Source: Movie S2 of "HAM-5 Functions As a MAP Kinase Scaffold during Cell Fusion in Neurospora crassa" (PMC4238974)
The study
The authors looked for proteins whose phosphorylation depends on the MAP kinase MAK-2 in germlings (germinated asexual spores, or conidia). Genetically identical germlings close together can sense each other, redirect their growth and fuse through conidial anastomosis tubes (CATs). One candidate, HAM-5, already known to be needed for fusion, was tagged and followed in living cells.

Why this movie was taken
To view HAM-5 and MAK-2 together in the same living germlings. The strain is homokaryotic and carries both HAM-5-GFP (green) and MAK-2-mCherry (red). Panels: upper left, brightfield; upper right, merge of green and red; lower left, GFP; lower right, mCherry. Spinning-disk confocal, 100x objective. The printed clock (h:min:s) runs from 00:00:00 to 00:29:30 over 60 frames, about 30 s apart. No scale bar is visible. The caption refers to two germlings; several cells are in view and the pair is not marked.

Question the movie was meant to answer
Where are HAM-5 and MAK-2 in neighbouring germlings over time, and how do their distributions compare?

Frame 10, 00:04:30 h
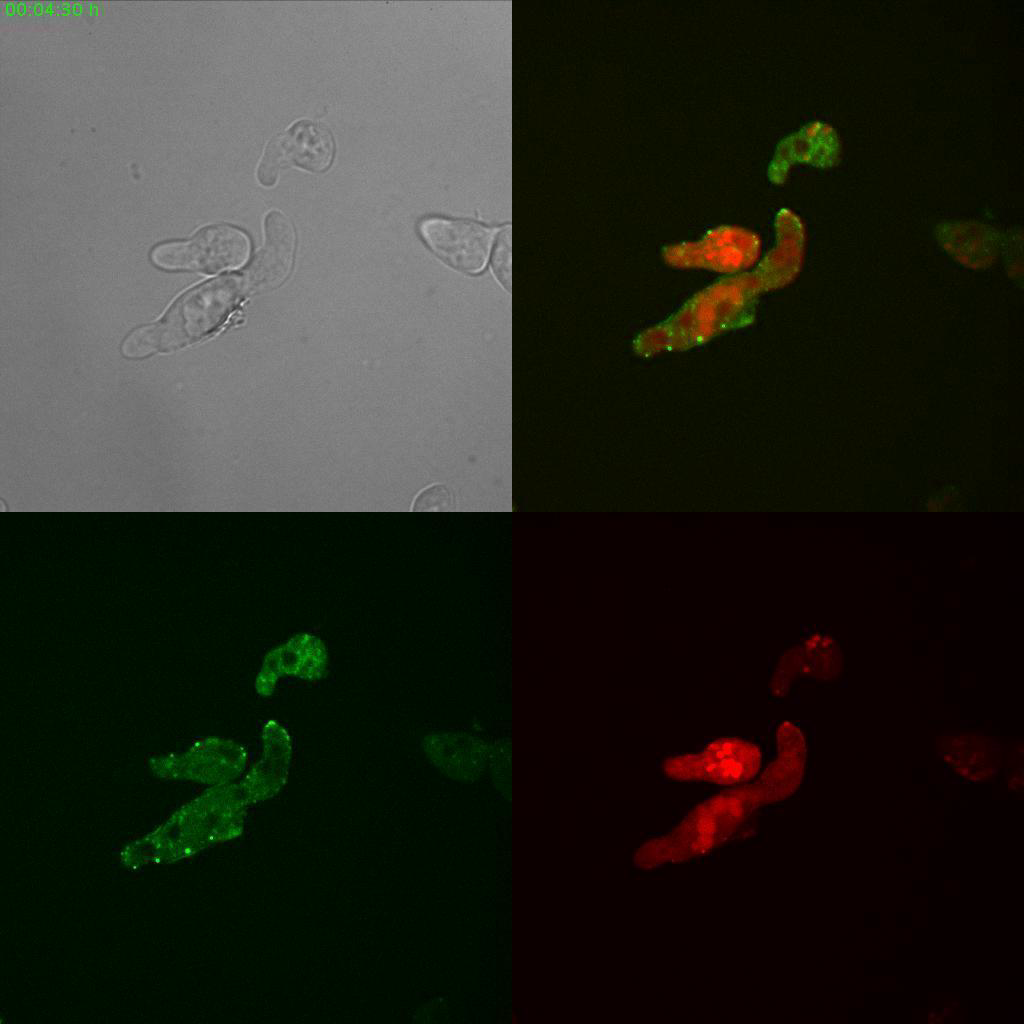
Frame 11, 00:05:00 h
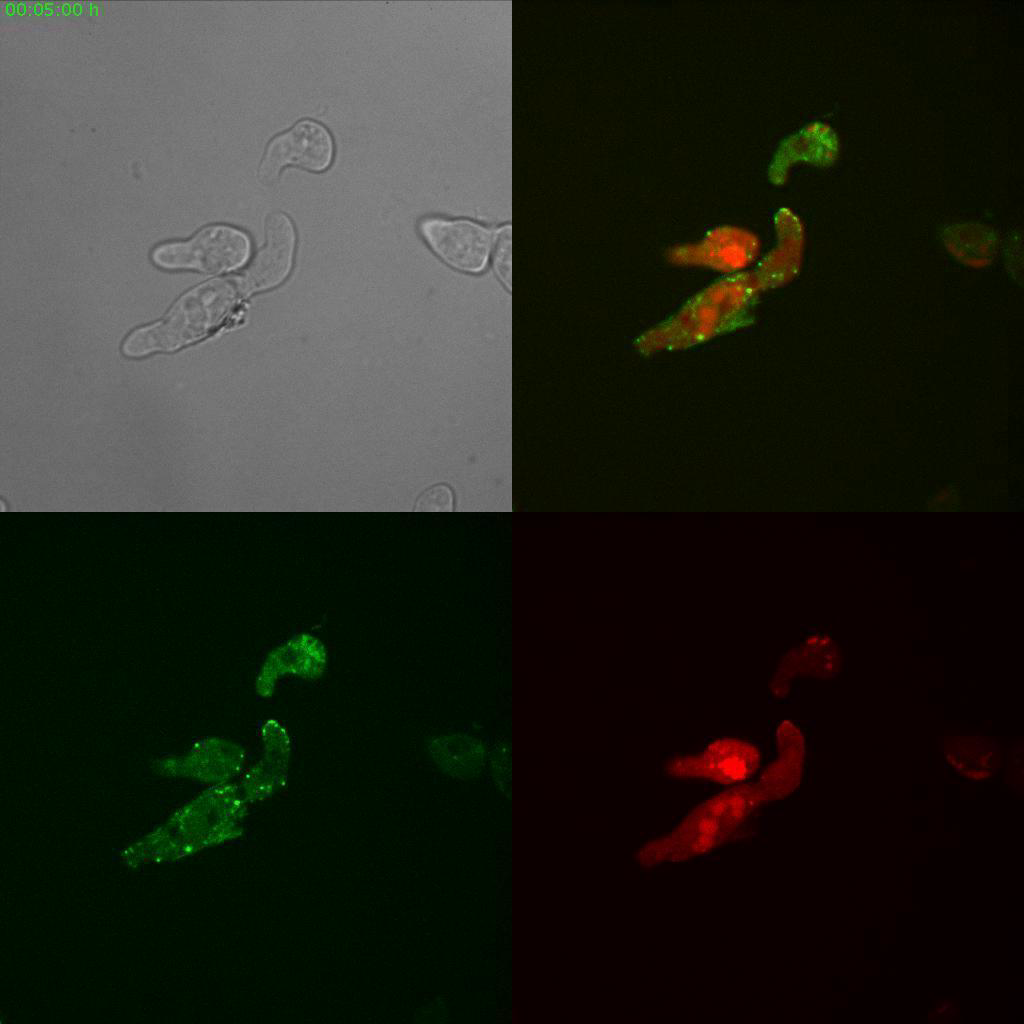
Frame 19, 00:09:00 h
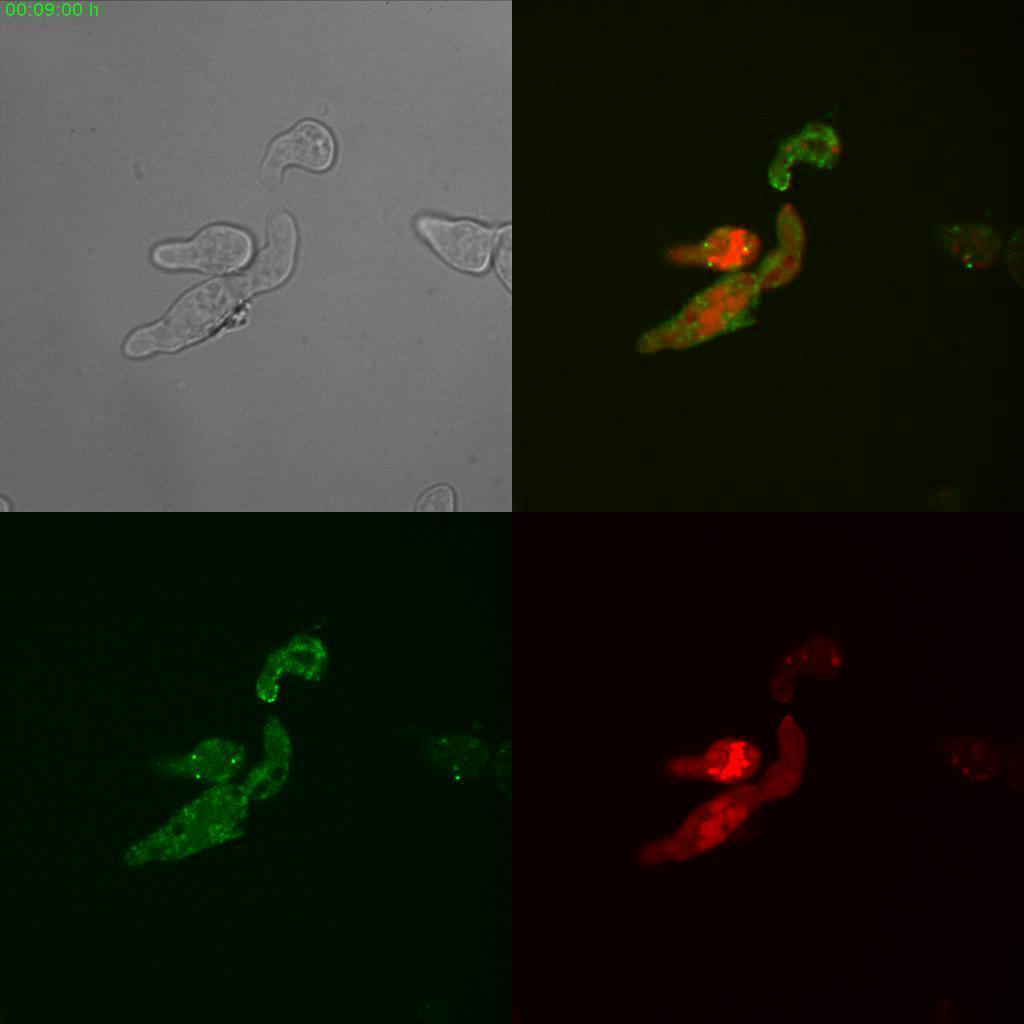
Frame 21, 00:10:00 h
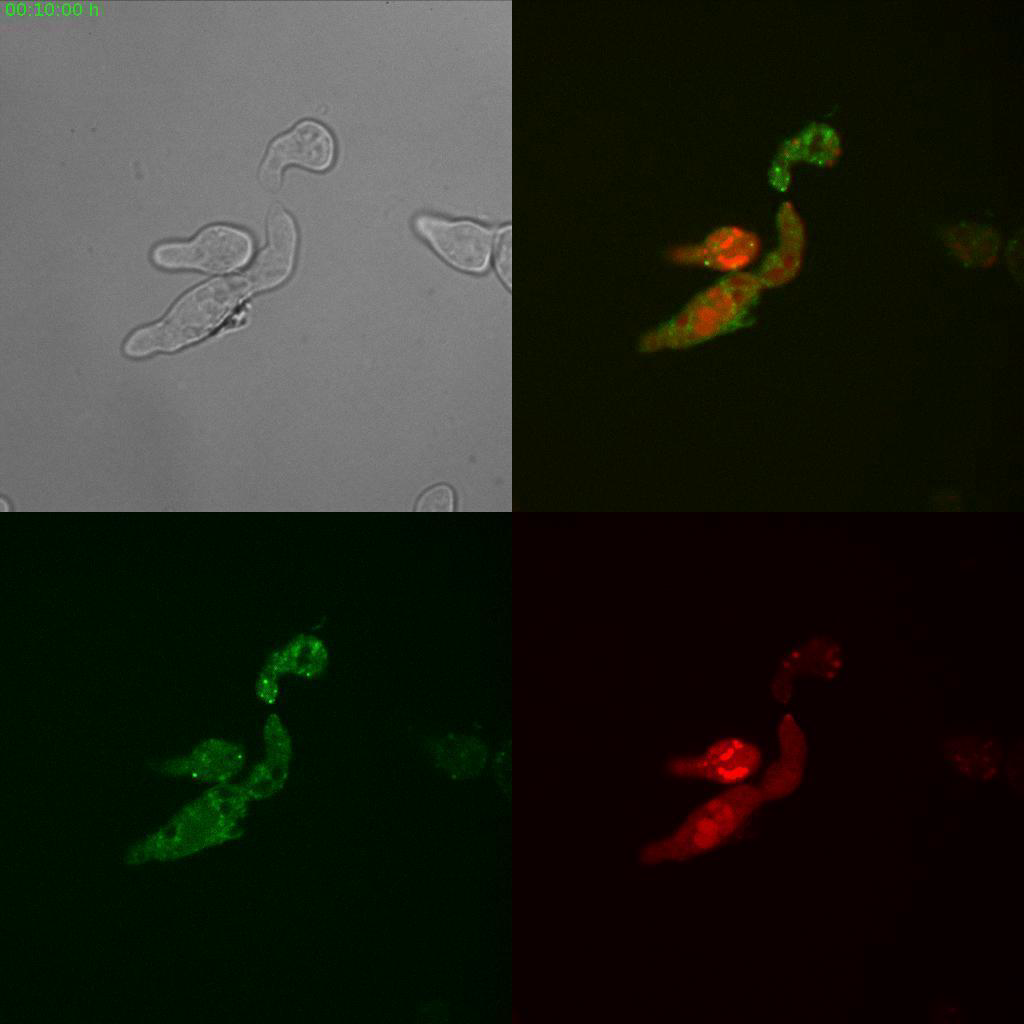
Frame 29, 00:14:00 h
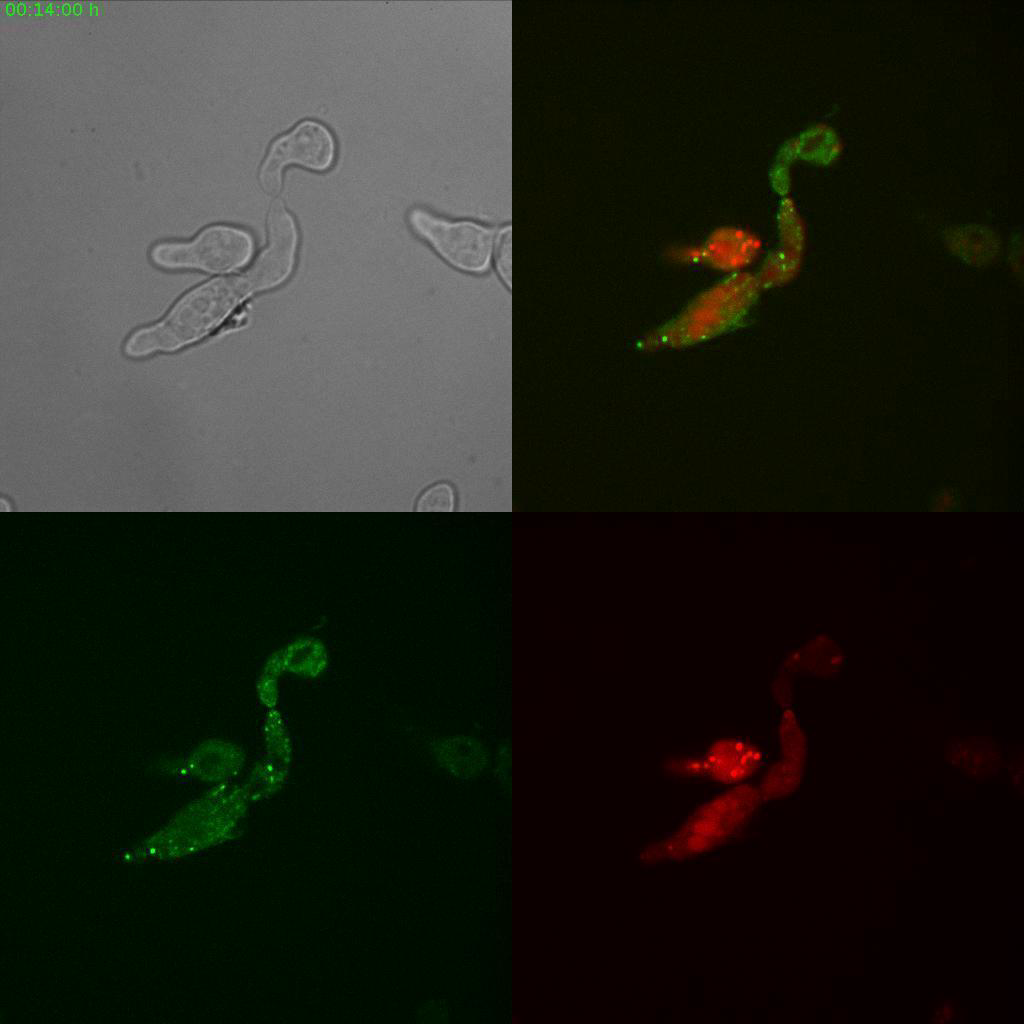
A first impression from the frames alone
MAK-2 gathers at the large tip before visible HAM-5 clusters, in three successive cycles. Seen: a MAK-2 cap appears at about 1:30, 9:00 and 17:00. HAM-5 becomes focal there at about 3:00, 10:00-10:30 and 18:30. In the first cycle MAK-2 also leaves about a minute earlier (about 5:30, against 6:30 for the HAM-5 puncta). Known: HAM-5 is reported to act as a scaffold for MAK-2, so simultaneous or HAM-5-first arrival would be the simple expectation. Inference: a first wave of MAK-2 may arrive through another anchor and help trigger HAM-5 clustering, or unclustered HAM-5 may bring it unseen. The small lead repeats but rests on one tip, 30 s sampling and drifting focus.

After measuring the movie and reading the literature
Kinase cap precedes scaffold at one tip only
At one growing fungal tip a weak cap of the kinase MAK-2 appeared 1 to 1.5 minutes before its scaffold HAM-5 clustered, in 3 of 3 cycles, but none of three other sites showed such a lead clearly, so it is a lead and not a rule.

First, what counts against the claim. MAK-2 led HAM-5 in 3 of 3 arrivals at the large germling's tip, but in 0 of 2 at the upper tip facing it and in 0 of 2 clean arrivals in the hyphae of Movie S5. Red signal is poor at the upper tip and on the receptive hypha, so those are weak negatives. The homing-hypha tip is the best one: both proteins start in the same 30-s frame. The decisive tests (fast z-stacks, swapped tags, many pairs, courting tips without HAM-5) cannot be done with these files.

When two Neurospora germlings court, each tip alternately gathers and releases a signalling complex. The paper says HAM-5 and MAK-2 do this simultaneously and cites this movie. At the large tip that is not quite what the pixels show. In cycle 2 the MAK-2 tip-to-shaft ratio steps from 1.21 to 1.65 at 9:00 while HAM-5 stays at its trough of 0.92; HAM-5 creeps up at 9:30 and jumps at 10:30. Cycle 1 has the same shape, and so does cycle 3 measured below the neighbour's HAM-5 ring. The merge panel agrees.

Only the foot of the wave leads. At 20% of amplitude the lead is about 1.3 min in cycles 1 and 2; at half-maximum it is 0.25-1.06 min in cycle 1 and zero in cycle 2; cross-correlation peaks at zero lag. The claimed earlier exit of MAK-2 is a tail in one cycle.

GFP bleed-through and exposure order cannot make this lead, and focus was steady as cycle 3 began. Compression and focus remain possible contributors, since red is blocky.

I now lean slightly to unequal visibility: the two arrive together, and HAM-5's strong later clustering hides its early foot. An isolated germling without HAM-5 shows no MAK-2 puncta or visible cap (Fig 5B). Two-step recruitment stays open, because red is up while GFP is flat, and because MAK-2 without visible HAM-5 is reported at tips of non-communicating hyphae. That MAK-2 triggers HAM-5 clustering is untested here, and HAM-5 clusters without it in mutants.

Figures 3, 5-8 and S6 contain no two-channel time trace. Three searches found no report of this order, but one follow-up paper could not be opened.

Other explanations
1. Two-step recruitment (about 30%): a minor MAK-2 pool docks without clustered HAM-5, then HAM-5 assembles and brings the rest. For: 3 of 3 cycles at this tip; rise/fall hysteresis in cycle 1; Dettmann 2014 states that HAM-5, in contrast to MAK-2, was not detected at the apex of non-communicating hyphae. Against: 0 of 2 at the upper tip, 0 of 2 in S5, Fig 5B, lag 0.
2. Optical or codec cause (about 25%): focus, axial chromatic offset, chroma blocks. For: brightfield sharpness dips at frames 17-19; red is blocky and the upper-tip spots look like blocks. Against: steady focus at the start of cycle 3 (frames 33-37); both red panels agree; large focus jumps (frames 50-51, 59-60) lower both channels.
3. Chance or other (about 5%): one tip, three events.
Excluded as the cause: GFP bleed-through (red rises while GFP is flat); exposure order (at most 30 s).
Not supported: MAK-2 triggering HAM-5 clustering. HAM-5 puncta form, and sit at tips, without MAK-2.

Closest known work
Nearest: PMC4238974 (source, opened): same strain and movie, reports identical and simultaneous dynamics. What is left as new is only a MAK-2 onset lead at one tip at a 20% threshold, 3 of 3 cycles.
PMC4239118 (Dettmann 2014, keyword passages opened): HAM-5 and MAK-2 'strictly co-localized' at oscillating tips; HAM-5, in contrast to MAK-2, not detected at the apex of non-communicating hyphae; HAM-5 complexes form without MAK-2. No order within a cycle in the passages read.
PMC13075794 (EOP-1, 2026, keyword passages opened): describes the cascade assembling at the membrane together with HAM-5; no MAK-2 lead in the passages read.
PMC4858782 (HAM-14, 2016): tried, not in the open collection, so it may hold such timing.
PMC6987382 (WHI-2): search listing only.

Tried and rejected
Cross-correlation as support: peaks at lag 0 in both movies.
Upper tip as a second case: no lead in the rise directly before HAM-5 in 0 of 2 arrivals. Its earlier red spots (frames 9-12, 25-26) are too dim and blocky to use.
S5 receptive surface: red too weak to exclude a small lead, none seen. S5 contact-stage red spot (frames 23-32): cannot be assigned to one hypha.
Fourth cycle of the large tip: focus jumps and overlap with the neighbour.
Earlier departure of MAK-2: tail only, cycle 1; a hint at S5 frame 18 may be focus.
S3 as a positive control for lag: opened, not measured, so the lag method has no independent positive control.
My first draft favoured two-step recruitment at 50%; the upper-tip and S5 counts and Fig 5B lowered it.

